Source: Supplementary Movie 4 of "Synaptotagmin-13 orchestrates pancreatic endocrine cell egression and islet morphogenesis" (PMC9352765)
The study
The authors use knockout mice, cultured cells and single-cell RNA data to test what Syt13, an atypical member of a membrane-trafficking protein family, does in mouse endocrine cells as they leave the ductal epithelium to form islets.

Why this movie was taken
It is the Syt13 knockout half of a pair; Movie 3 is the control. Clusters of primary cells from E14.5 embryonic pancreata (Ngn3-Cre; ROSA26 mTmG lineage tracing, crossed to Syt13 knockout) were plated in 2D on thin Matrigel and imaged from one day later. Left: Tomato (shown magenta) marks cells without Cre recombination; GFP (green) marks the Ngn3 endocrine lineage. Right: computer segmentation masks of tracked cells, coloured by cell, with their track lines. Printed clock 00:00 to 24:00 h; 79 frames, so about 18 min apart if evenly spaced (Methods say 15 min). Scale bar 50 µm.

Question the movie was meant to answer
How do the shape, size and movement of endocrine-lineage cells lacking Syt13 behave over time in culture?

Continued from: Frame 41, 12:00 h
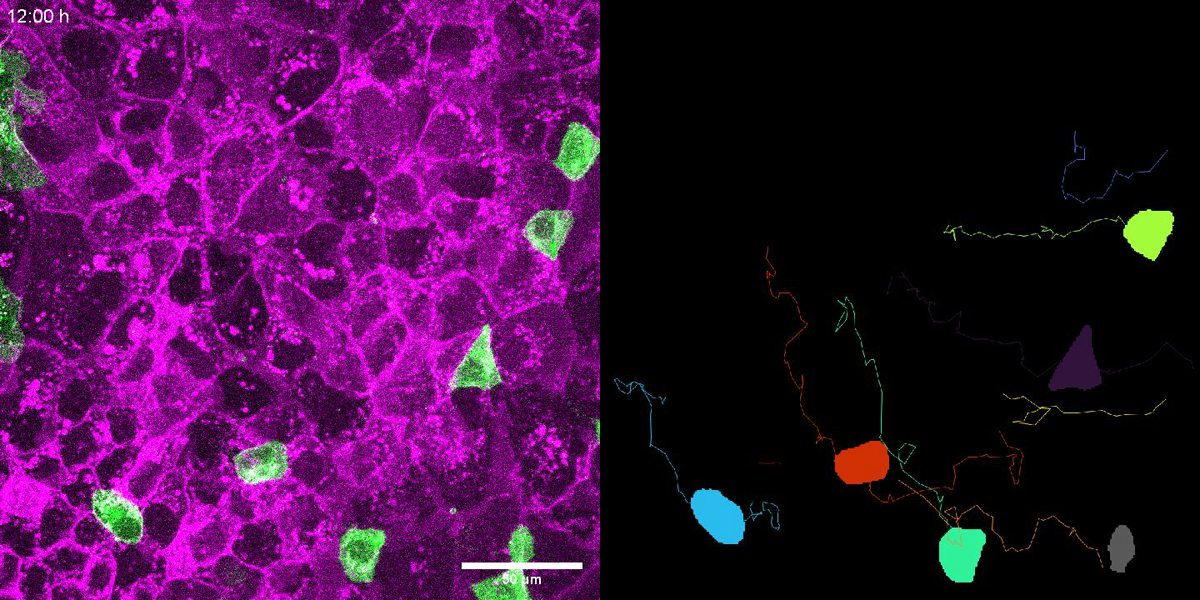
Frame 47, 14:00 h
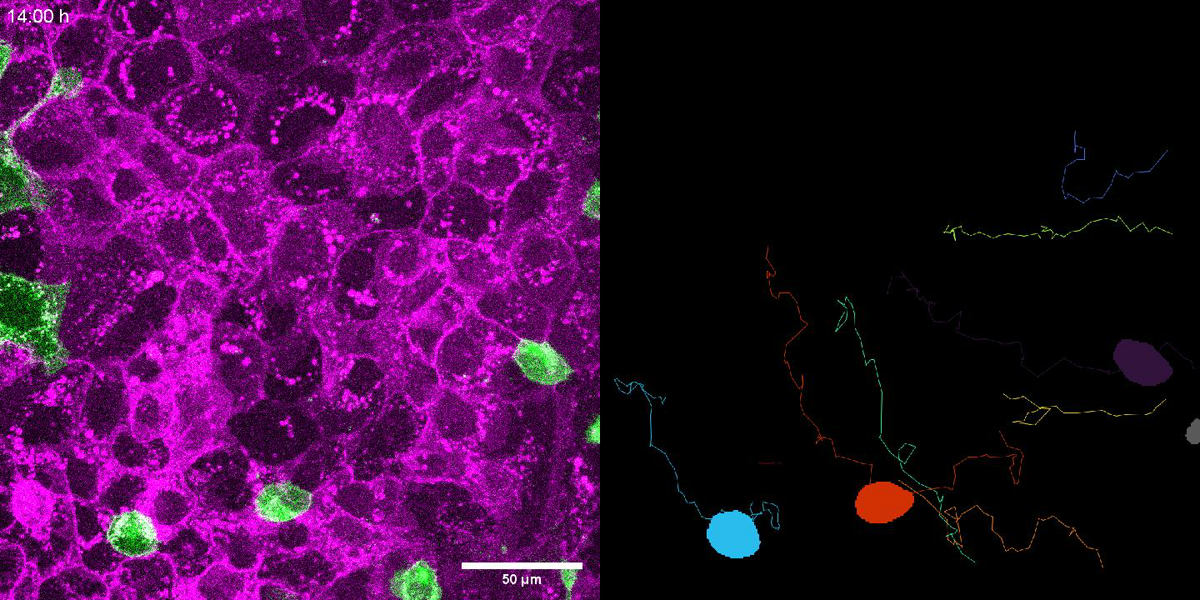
The knockout sheet continues to flow outward and toward the lower edge. The best-placed comparison supports carrying: the former teardrop cell's inner neighbour moves about 19 µm, and a Tomato-positive cell just above it moves about 20 µm in a similar direction. The innermost tracked cell shifts only about 10 µm and rounds up, so the flow remains uneven.

The central cell moves in steps. It pulls in its triangular tip and advances about 14 µm by 12:45 h, stays almost still and compact until 13:30 h, then moves another 14 µm as an oval. Release of a stretched attachment could explain the first step; its own motility or a surge of flow could explain the second.

The adjoining lower profiles are joined at 12:15 h, favouring a constricted process of the star-shaped cell over division. That cell and the former outer pair mostly leave the field, so their lost masks do not mean death. Entering at the inner edge, one lineage cell spreads broadly, while another GFP-positive profile draws into a thin strand with a swollen end, probably a stretched process.

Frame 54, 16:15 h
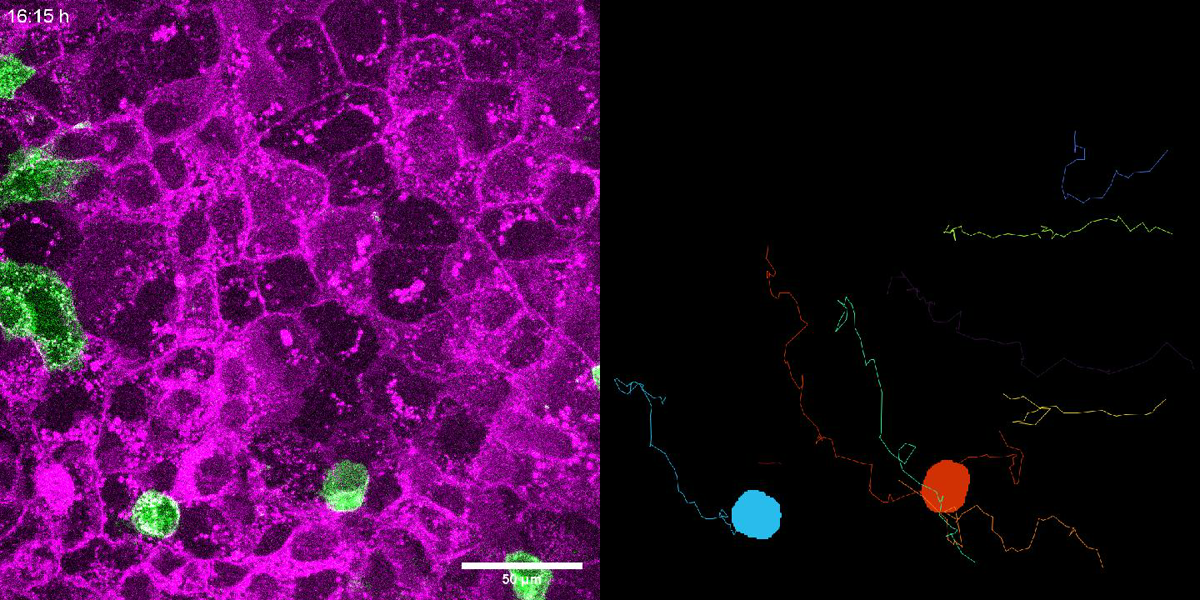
The knockout sheet stretches as it flows outward, so the gaps between lineage cells widen. The innermost tracked cell moves about 13 µm, its outer neighbour about 27 µm and the untracked GFP-positive cell at the lower field edge about 45 µm. A bright Tomato cell beside the innermost one shifts similarly, by about 11 µm, favouring carrying by tissue perhaps pulled from its spreading margin. Timing still differs: the innermost cell stalls after 15:30 h while its neighbour makes most of its advance after 15:15 h, so local slippage or motility probably contributes.

That neighbour turns from oval to angular, then compact, with GFP brighter on its lower side, perhaps because membrane is folded or the cell is tilted there. The central cell leaves the field.

At the inner edge, the thin strand branches, thins and is almost gone by 16:15 h, leaving a small fragment. Its probable parent cell now spreads a broad outward foot, and the large cell below curves into a crescent. Without Syt13, these cells can evidently still remodel processes.

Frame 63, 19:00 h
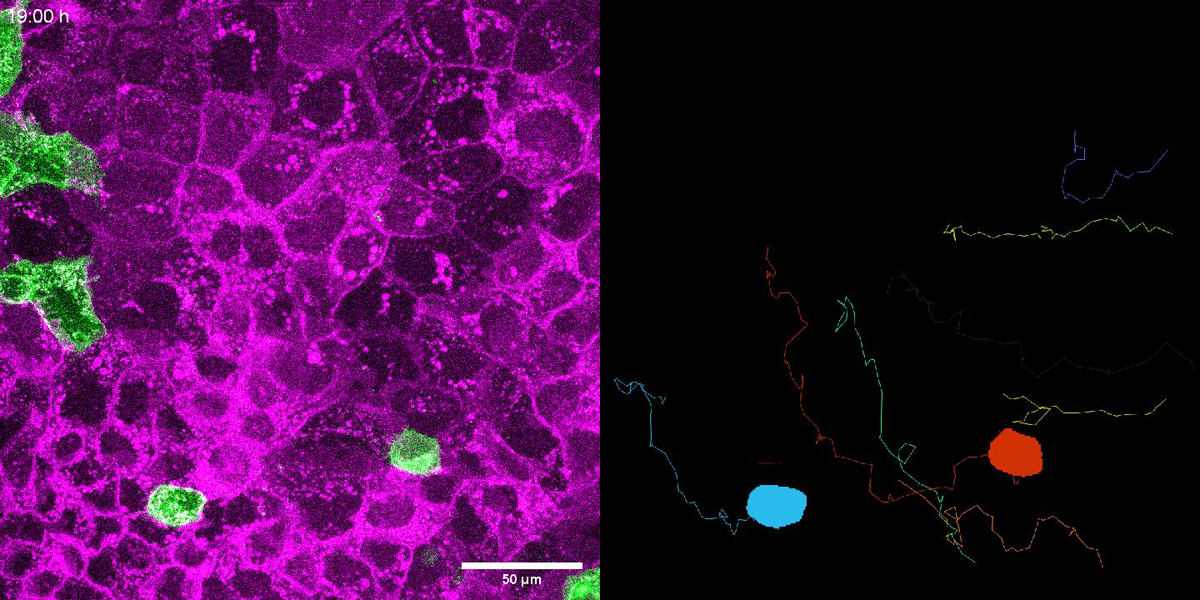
The knockout sheet still flows outward but now also turns away from the lower edge, and its lineage cells mostly follow. Between 16:30 and 17:00 h the outer tracked cell tapers toward its path and shifts about 9 µm while nearby Tomato-positive tissue moves about 8 µm, so this step looks carried. Overall it travels about 32 µm while the tissue around it moves about 28–31 µm in nearly the same direction. Carrying therefore explains most of its displacement here and leaves little need for its own motility. It turns square, then oblong, then compact.

The innermost tracked cell moves only about 9 µm, nearly all outward progress coming after 17:45 h, and its own surroundings also move much less than those of the outer cell. The flow is therefore steeper toward the margin, which widens the spacing between the two cells. The innermost cell flattens, points outward by 18:00 h, then shortens, possibly squeezing between small, crowded Tomato cells.

The outer cell's two-zone GFP pattern survives these reshapings, favouring a lasting tilt or overlap over a brief fold. At the inner edge, the upper cell keeps its broad foot as more of its body enters, while the crescent becomes angular with a tapered process. Without Syt13, remodelling continues, but no new cluster forms between the tracked cells.

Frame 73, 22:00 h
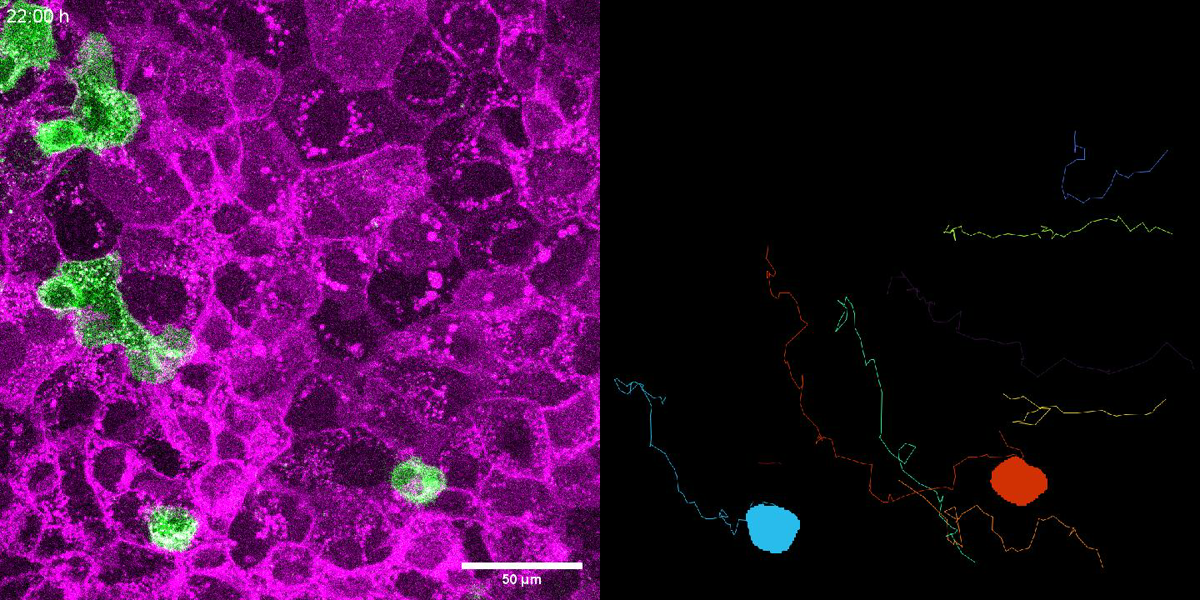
The knockout lineage cells entering at the inner edge show the clearest active shape change of this interval, which supports protrusive ability without Syt13. The lower one pushes out a broad, thin foot between 19:30 and 20:00 h. Its leading end advances roughly 35–40 µm by 22:00 h, while its body and the dark Tomato cell above it move only about 16 µm. Flow may carry the body, but the extra reach probably reflects protrusion and adhesion, as the cell's middle narrows into a neck. Tomato signal overlaps the foot, so it may slide over or under neighbours.

A rounded GFP profile with its own bright rim stays beside this body, so the former crescent was perhaps two touching cells. The upper cell extends an arm away from the lower edge by 21:15 h and keeps contact with a compact, bright GFP profile.

The two tracked cells stop advancing outward and drift 10–12 µm toward the lower edge: the innermost mostly before 20:00 h, the outer mainly after 20:30 h. This mismatch argues against rigid carrying.

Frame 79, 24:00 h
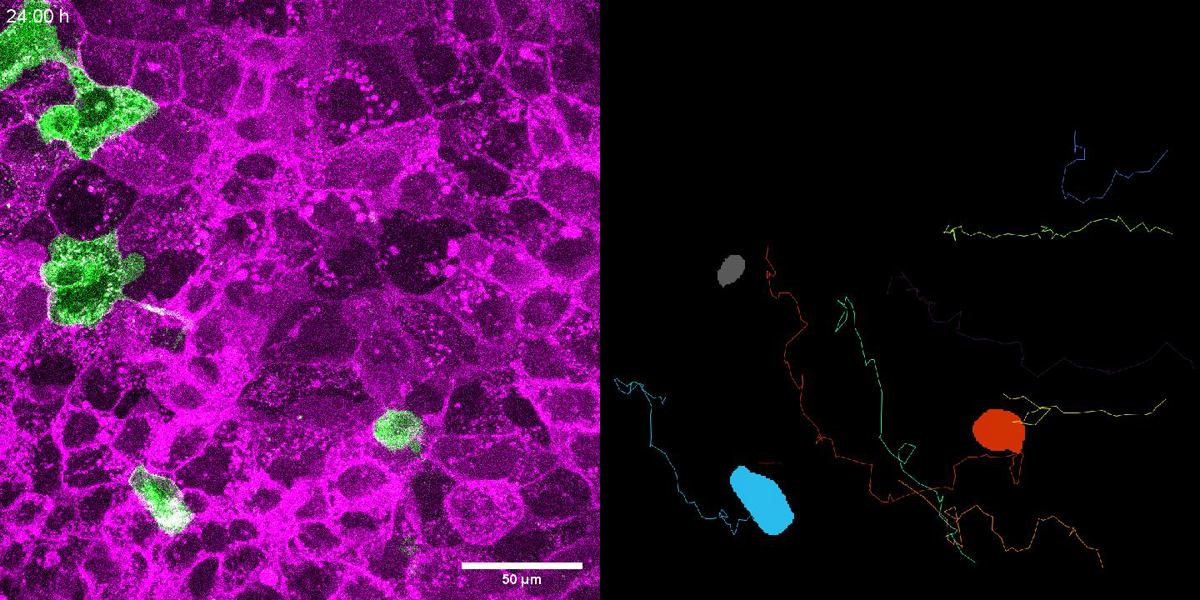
The knockout sheet reverses, and its lineage cells follow incompletely. Around the two tracked cells, Tomato-positive tissue slides about 25–32 µm inward and away from the lower edge. The outer cell follows by about 22 µm while staying compact, whereas the innermost follows by only about 12 µm and elongates to roughly 34 µm. Carrying with slippage fits best; the innermost cell may also be held by adhesion or drawn out as its neighbours pass.

The lineage cells can protrude, but here the protrusion does not carry the cell forward. The lower inner-edge cell keeps its broad foot until about 23:00 h, then withdraws it within 45 minutes, leaving a thin strand that resembles a retraction fibre. Its body gathers into a lobed mass almost in place, with the rounded GFP-positive cell still beside it, so distal adhesion probably loosened before the body was released. Tissue sliding back near the foot may have helped. The new small mask marks a lobe on its outward side, probably not a new cell.

Above it, another lineage cell's arm links to the GFP-positive cell at the field corner by 23:15 h and narrows to a neck. This late contact may not last. The tracked cells remain unclustered, and any Syt13-dependent defect still requires comparison with the control.

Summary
Ngn3-lineage cells normally leave the pancreatic duct by remodelling membrane, adhesions and cortex, then gather into islets. Here, Syt13-knockout lineage cells sit in a Tomato-positive sheet that spreads on Matrigel, contracts and respreads at its margin (01:45–02:45 h), flows outward, and slides back after 22:00 h. Tissue around most tracked cells moves similarly, so much of their displacement is probably passive; slippage and their own motility account for the mismatches. One cell stretches into a teardrop (04:30 h), withdraws its tail (05:15 h) and travels about 25 µm by 06:30 h while its surroundings move about 10 µm; it is displaced about 120 µm by 12:15 h, when its mask is lost. Its inner neighbour is displaced about 130 µm over 24 h, and the innermost tracked cell about 60 µm. Most tracked cells alternate between compact and angular forms. A crescent cell stays stretched along a gap until the gap closes around 12:00 h. Two outer cells come together by 07:45 h, after one moves inward against the flow, and are separated by 11:30 h. Later, untracked lineage cells enter from the inner side, form broad feet and withdraw one after 23:00 h. The two cells still tracked at 24:00 h remain separate.

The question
This movie answers the question partly. Without Syt13, lineage cells still change shape, protrude, retract and change position (04:30–06:30, 19:30–24:00 h), at about 9–16 µm per hour along their paths, tissue flow included. The tracked cells form only a transient pair (07:45–11:30 h). Most tracked profiles look compact, roughly 20–25 µm across, with the crescent cell an exception. All eight long-tracked profiles gain projected area, by about 10 to 80% (the central cell from 182 to 325 µm², the crescent from 366 to 642 µm²). This probably reflects flattening in a spreading sheet as well as any growth. In the control, Movie 3, mask areas show no such rise (median about 245 µm² early and 190 µm² late) and paths run at roughly 7–12 µm per hour. With one cluster of each genotype, a knockout field that flows strongly, and cells leaving it, these differences cannot be assigned to Syt13; several clusters and motion measured relative to neighbours are needed.

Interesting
First, contact between lineage cells varies: the outer pair separates, whereas untracked inner cells appear grouped at 24:00 h. The control also shows both outcomes, one group losing a cell between 12:15 and 14:15 h and one pair still touching at 24:00 h, so transient contact is not specific to the knockout. Adhesion may depend on local crowding or maturation. I am confident of the separation but not that the inner contacts are adhesive. Live E-cadherin imaging with hormone staining afterwards, in both genotypes, would test this.

Second, the inner cell's foot reaches 35–40 µm but withdraws without the body following (19:30–24:00 h). Front adhesion may fail to couple to body traction, or the sheet sliding back may pull it loose. The event is clear; its cause and any Syt13 link are guesses. Paxillin and actin reporters, traction microscopy and Syt13 re-expression could test them.

Third, Tomato-positive granules ring the nuclei of many surrounding cells (14:00 h). Control cells contain similar granules at a similar time, so they are not a knockout effect by themselves. They could be internalised membrane in endosomes or lysosomes, or culture stress. I am sure of the granules, not their identity. Rab7 or LAMP1 staining and uptake assays would distinguish these possibilities, and counts in both genotypes would show any quantitative difference.

